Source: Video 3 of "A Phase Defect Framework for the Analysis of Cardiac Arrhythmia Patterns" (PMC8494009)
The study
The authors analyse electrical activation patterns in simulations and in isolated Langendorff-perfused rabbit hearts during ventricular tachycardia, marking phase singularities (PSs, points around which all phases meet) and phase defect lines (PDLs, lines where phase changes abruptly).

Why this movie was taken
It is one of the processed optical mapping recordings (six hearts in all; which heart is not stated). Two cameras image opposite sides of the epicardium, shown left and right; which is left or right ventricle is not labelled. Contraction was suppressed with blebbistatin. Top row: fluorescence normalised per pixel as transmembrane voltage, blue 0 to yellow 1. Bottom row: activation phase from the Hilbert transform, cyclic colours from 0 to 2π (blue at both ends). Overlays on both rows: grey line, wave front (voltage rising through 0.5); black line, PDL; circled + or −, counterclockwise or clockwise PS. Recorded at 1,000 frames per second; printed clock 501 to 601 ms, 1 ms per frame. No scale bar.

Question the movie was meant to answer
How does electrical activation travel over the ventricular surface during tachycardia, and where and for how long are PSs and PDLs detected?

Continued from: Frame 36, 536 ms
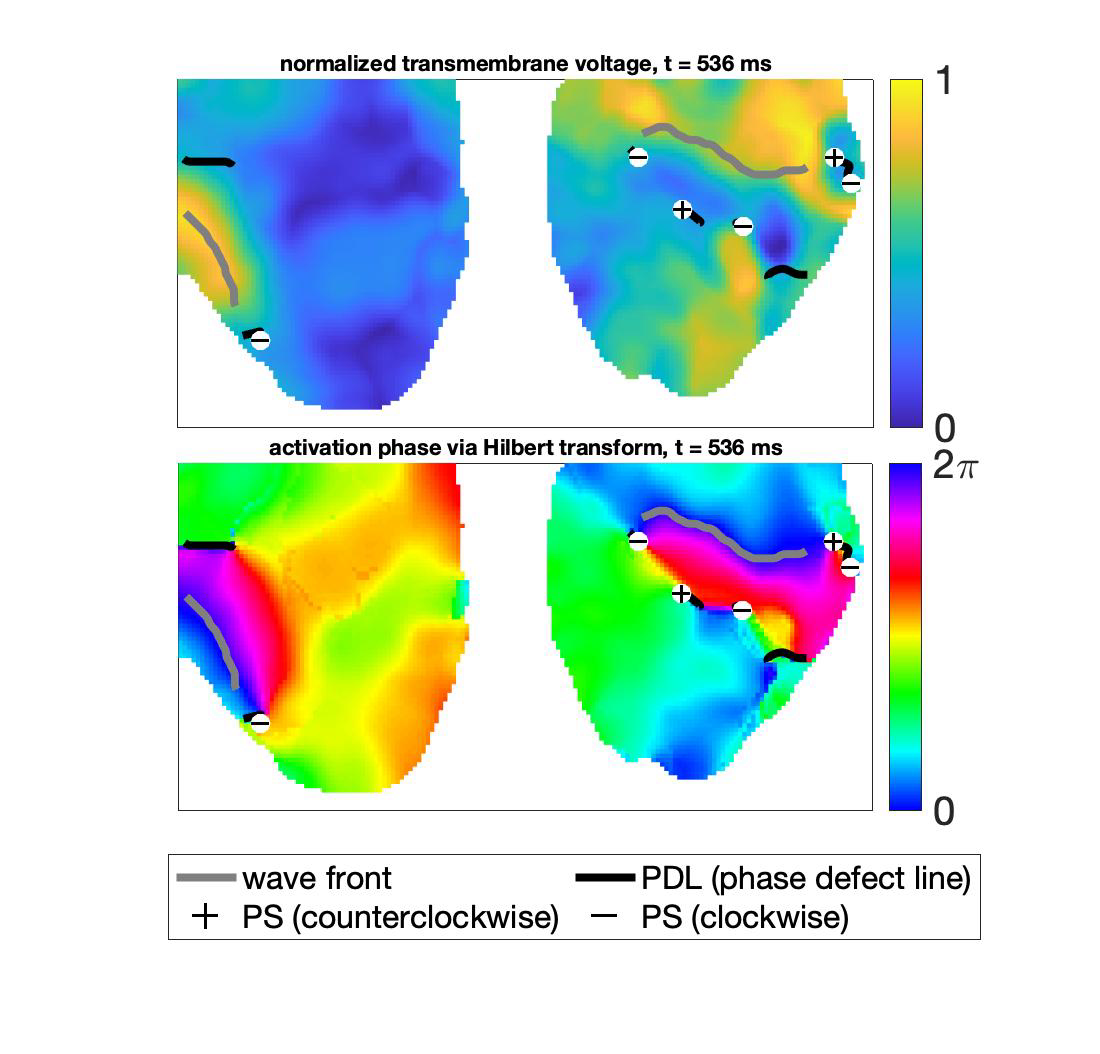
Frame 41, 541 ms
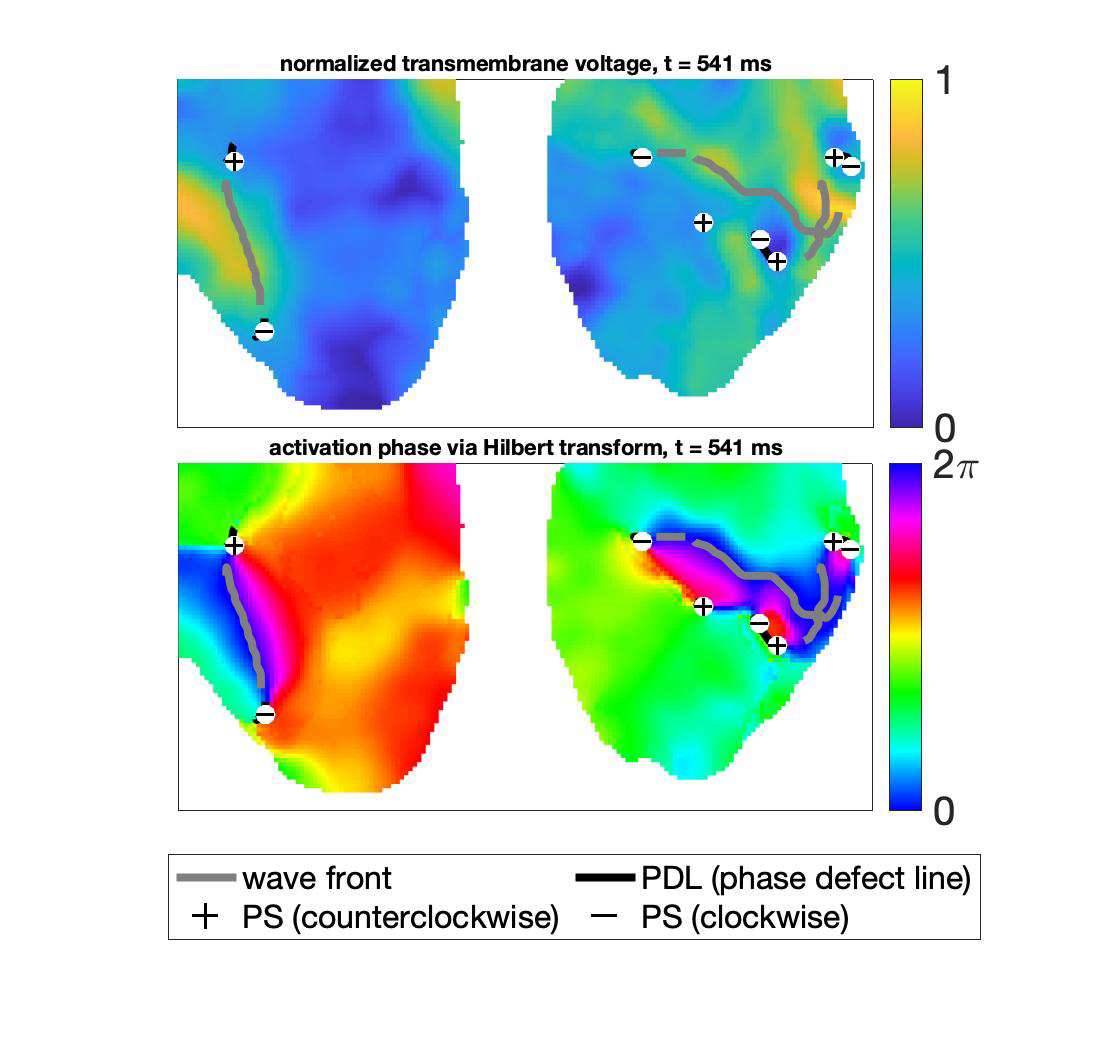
In the right view, the basal wave turns unevenly into the remaining excitable muscle. Its outer part runs down the outer flank, which earlier lay beyond the PDL and had not been re-excited, while its inner part creeps toward the gap and stays attached to the almost stationary central − PS. Slow travel there probably reflects weak or incompletely recovered tissue, since voltage near the gap changes little. The near flank ahead is still repolarising and may block a return through the gap, so the clockwise circuit remains unclosed.

The outer-flank PDL shortens and gives way to a + PS from 537 ms beside a small unexcited pocket. An intermittent PDL joins it to the neighbouring − PS, while the central + PS drifts outward, consistent with a shifting block border rather than fixed pivots.

In the left view, the wave moves inward. The basal PDL shrinks to its inner end, so the front now spans a + and a − PS: figure-of-eight geometry, without demonstrated rotation. The far-flank base also begins depolarising.

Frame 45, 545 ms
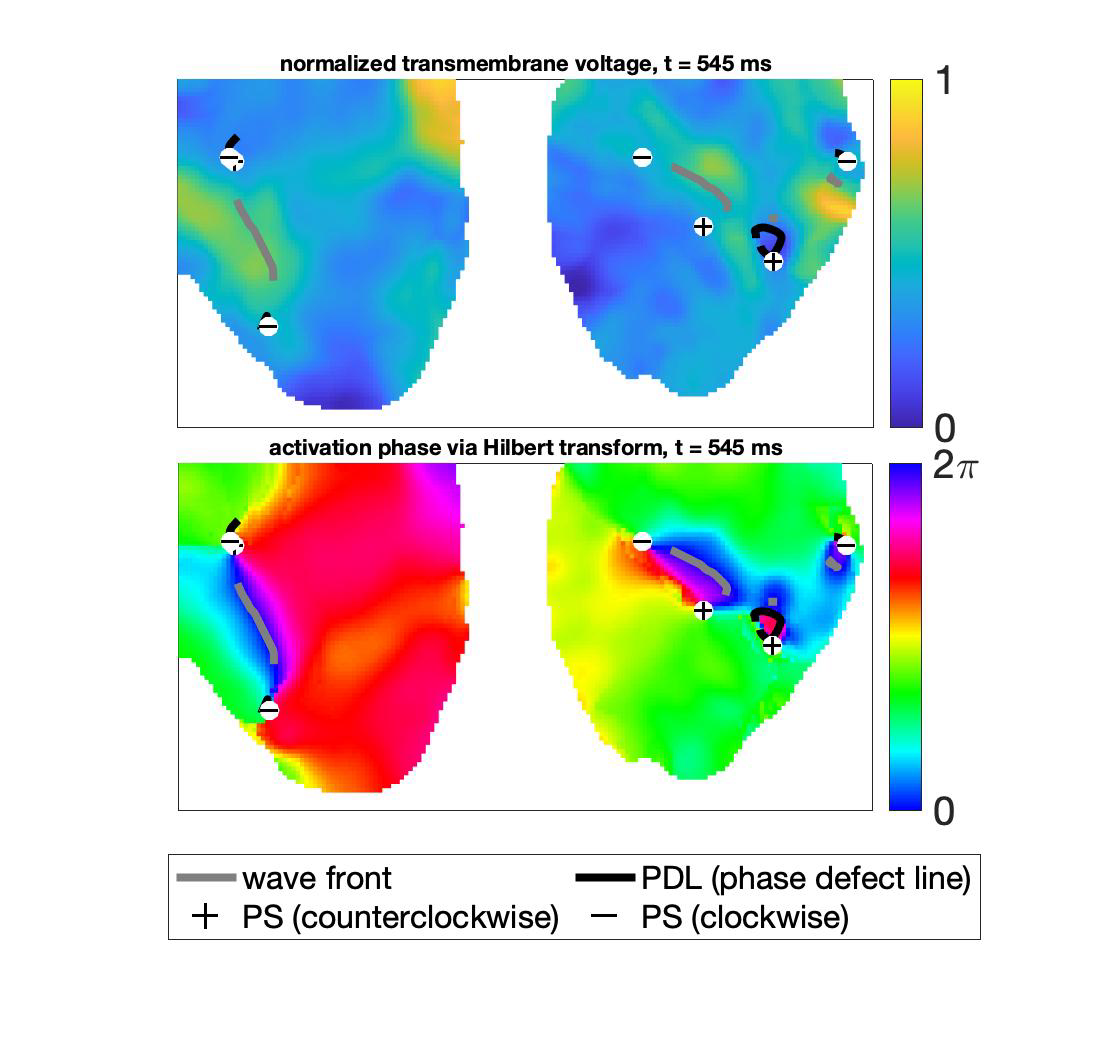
In the right view, the basal wave dies out on the outer flank, where it raises voltage only weakly. Its front there is almost gone by 545 ms, leaving a small pocket at low voltage that has not activated. From 543 ms a PDL curls around this pocket and its − PS disappears, while a + PS stays at the apical end. The pocket is near its lowest voltage, so the wave was perhaps too weak to drive it, rather than stopped by refractoriness alone; the pocket is also small enough for weak signals to exaggerate the phase step. The remaining front creeps through the gap between the nearly stationary central PSs, while the base and apex repolarise. The near flank recovers further but has not reactivated, so the clockwise circuit is still open.

In the left view, the early-flank front advances slowly as depolarisation behind it fades, perhaps a weakening wave. Its basal end now carries overlapping + and − PSs and a regrowing PDL, weakening my figure-of-eight reading. The far-flank base depolarises more strongly and spreads inward, and central muscle nears activation, so two waves may converge there.

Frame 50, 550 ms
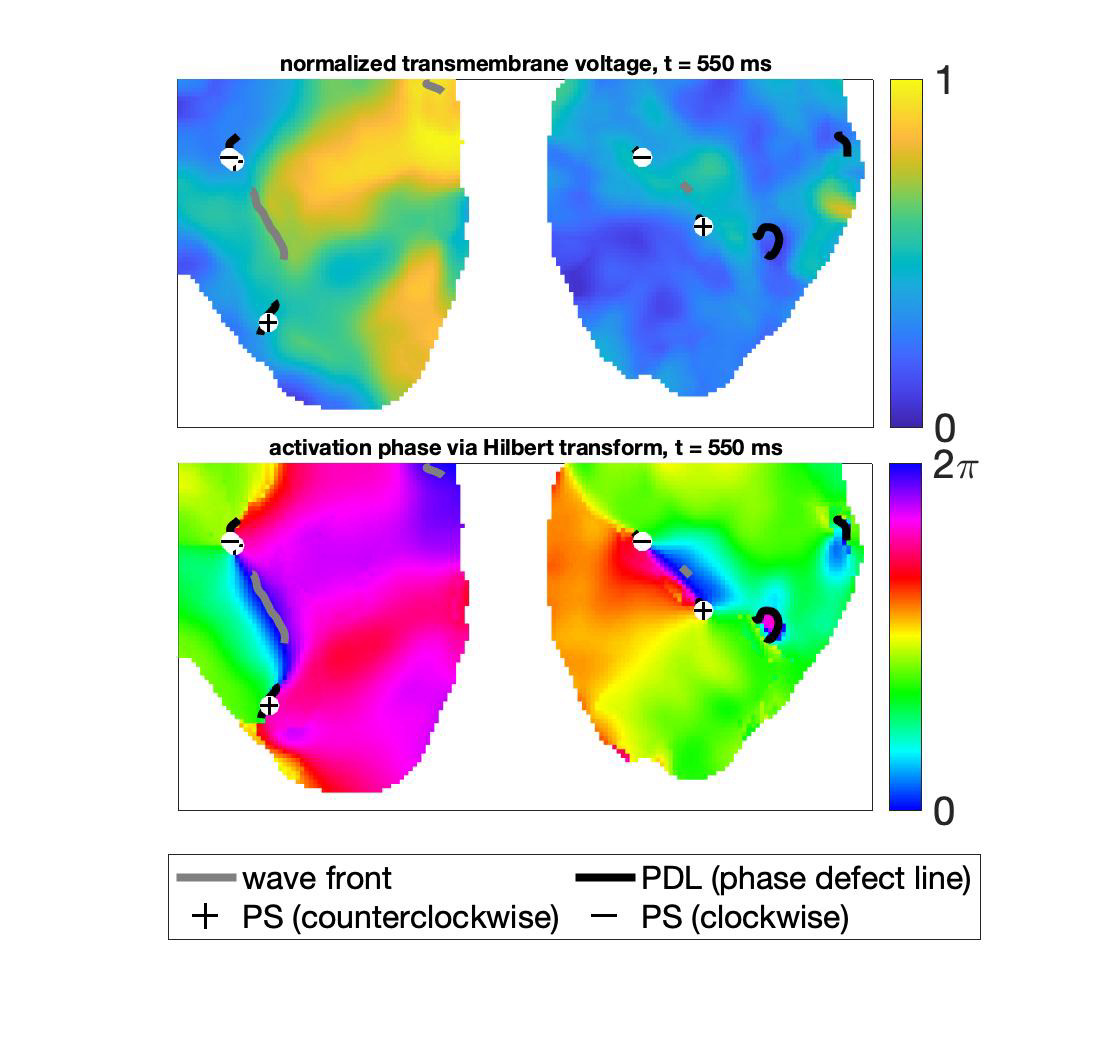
In the left view, the two-wave reading is partly borne out, and the newer activation dominates. Depolarisation from the far-flank base strengthens and extends inward as a broad band toward the early-flank front, while a separate site nearer the apex on the far flank passes mid-upstroke at about 546–547 ms. Muscle between them follows only at about 550–552 ms, which suggests a breakthrough from deeper or unseen tissue rather than simple surface spread. The drawn fronts, which mark the voltage crest, miss most of this rise. The early-flank front creeps inward as muscle behind it repolarises. The − PS at its apical end is joined by a + PS, clearly by 549 ms, and only the + remains at 550 ms, so it is not a credible rotor.

In the right view, repolarisation prevails. The gap's front shrinks almost to nothing between the stationary central PSs, with the near flank recovering but not reactivated; conduction there is failing or very weak. The pocket's + PS disappears by 546 ms and the basal-edge − PS by 550 ms, yet PDLs persist at both places, so the phase step outlasts its PSs.

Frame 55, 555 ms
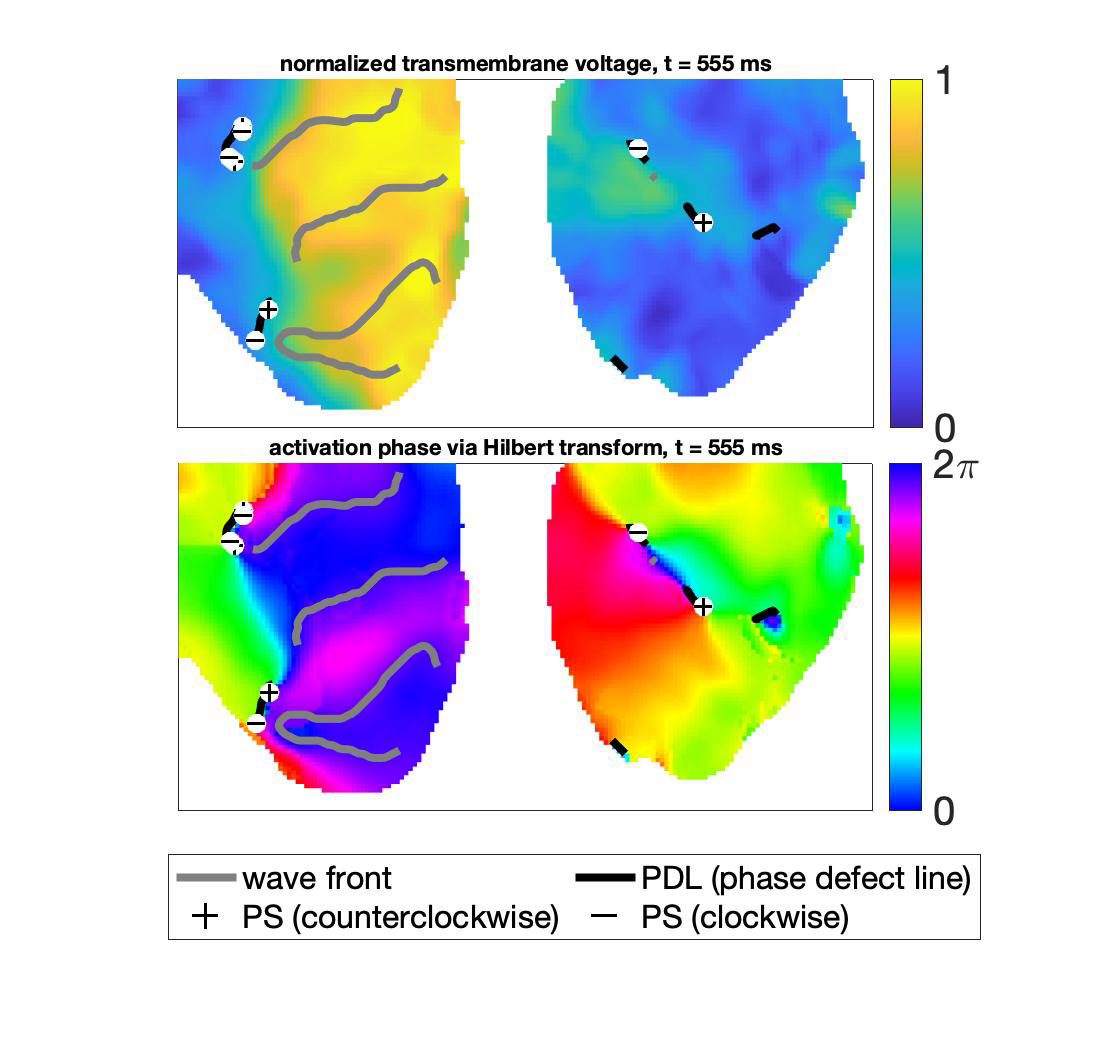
In the left view, the newer activation takes over everything but the early flank. The basal and apical depolarised regions strengthen and nearly fuse, leaving a shrinking, less excited strip. The basal front meets the early-flank front by 553 ms, opening separate paths toward base and apex. A front at the apical far-flank site appears only at 554 ms, then stretches across to the early-flank border within a millisecond. Because the line marks the voltage crest, this jump shows muscle peaking together rather than a wave travelling that fast. The upstrokes across this region had passed their midpoint within about 3 ms of each other (546–549 ms), which still favours broad input from deeper or unseen muscle, although fast surface conduction is possible. The early flank keeps repolarising and is probably refractory, so PDLs persist at that border; PS signs flip along them, arguing against stable rotors.

In the right view, I revise "failing": weak depolarisation now appears on the near-flank side of the gap, as if activation slowly crossed it, though a deeper source or electrotonic spread could explain it. PDLs extend into the gap from 551 ms, and the − PS briefly gives way to one at 554 ms, suggesting the central PSs are ends of a slow-conduction line. The basal-edge PDL disappears and the pocket's shortens.

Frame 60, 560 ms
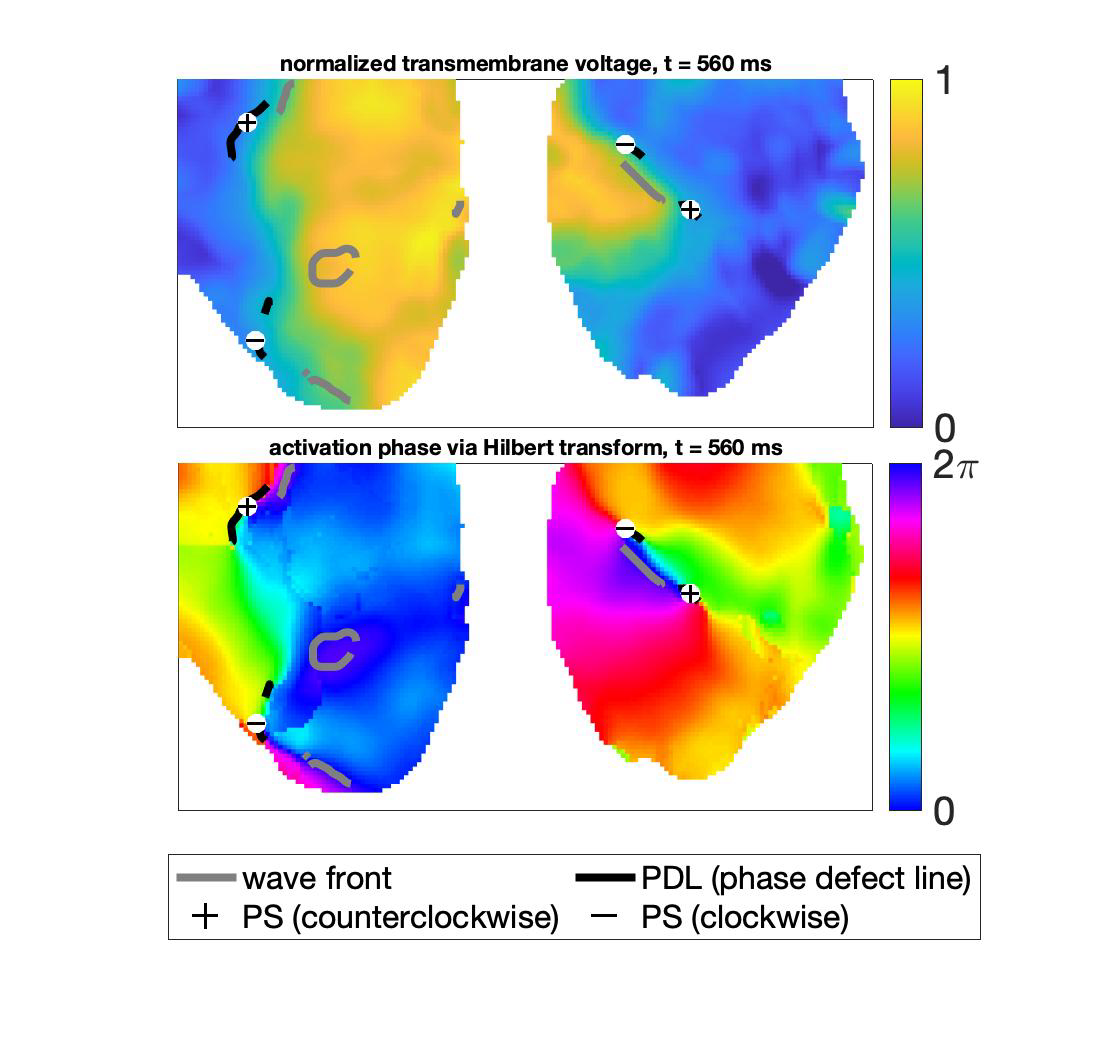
In the right view, activation gets through the gap and re-excites the near flank, closing the clockwise path around the central − PS. Mid-upstroke times now run in order round that PS: near side of the gap (511 ms), near flank (513), base (525–530), centre (534–538), then the near side again (553–555). About 15 ms of that is spent crossing the gap, so conduction there is probably slow. The drawn front again lengthens between the central PSs, repeating the 516 ms pattern about 44 ms later. That favours recurrent re-entry over a failing wave, although the extra basal arrival feeds the path and a deeper link across the gap remains possible. The counterclockwise path is less convincing: its apical arm stalled earlier, and muscle beyond it was reached from the basal side (535–538 ms). Both PSs drift slightly toward the near flank, and the pocket's PDL is gone by 556 ms.

In the left view, fronts enclose the last less excited strip by 558 ms and close in, leaving little to excite as early repolarisation begins. The early flank stays unexcited behind the border, now with + basally and − apically. Front remnants near both could turn into it as it recovers.

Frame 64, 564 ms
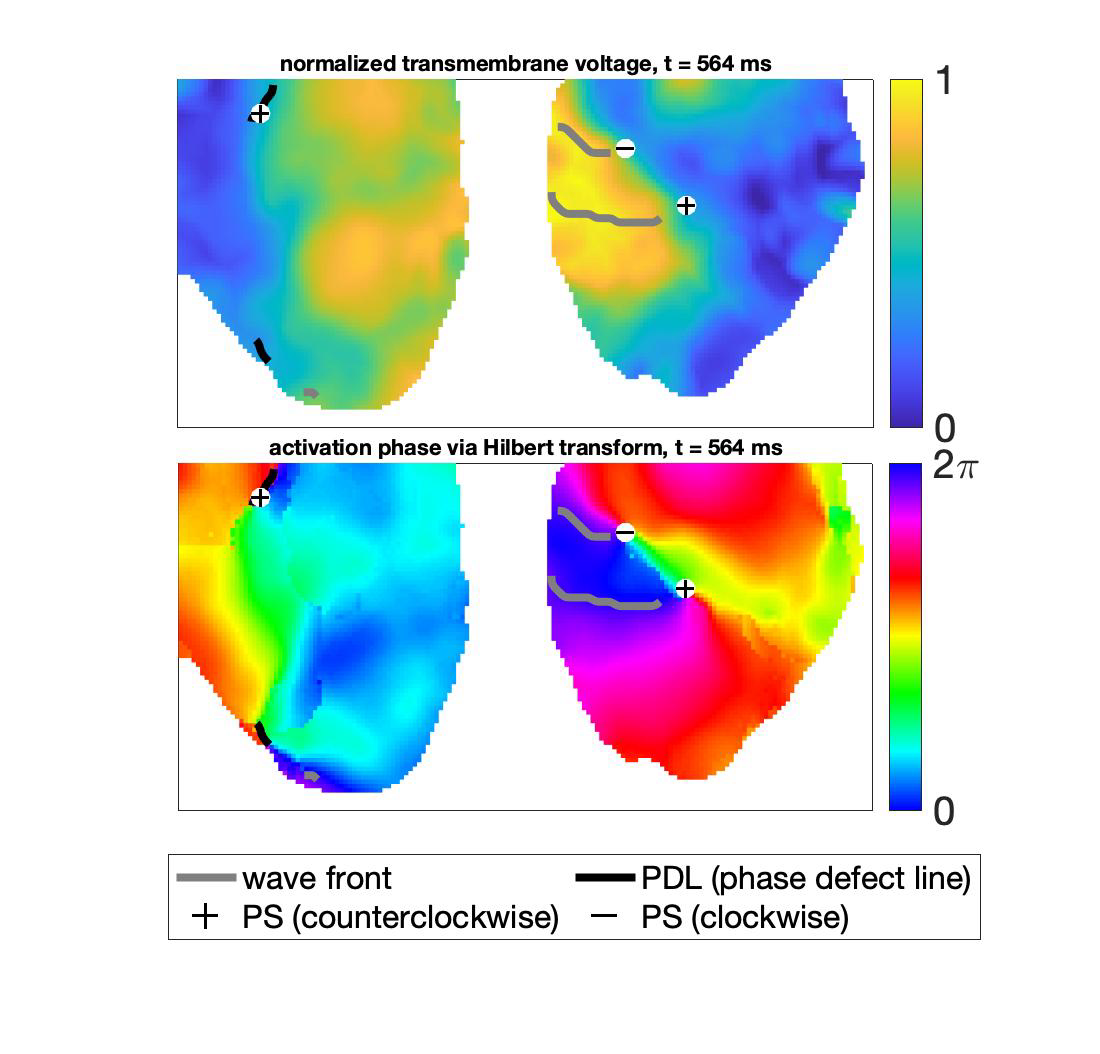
In the right view, the near flank completes the same split as one cycle earlier, which strengthens the case for recurrent re-entry. The drawn front bows out of the gap, reaches the flank edge by 563 ms and separates into a basal arm at the clockwise − PS and an apical arm near the counterclockwise + PS. This resembles 520 ms, about 44 ms later, and both PSs barely move. The short PDL beside the − PS disappears by 562 ms. Much of the flank depolarised before this front passed, so the front trails the upstroke; depolarisation is already spreading apically. A separate central patch at the basal edge also begins depolarising, so the unseen or deeper source probably recurs and rotation alone is insufficient.

In the left view, the central and basal front remnants vanish by 562 ms and repolarisation spreads, patchily. The early flank stays unexcited, so the turning I suggested has not occurred, though its phase advances toward activation. The apical − PS is lost by 564 ms while a PDL remains.

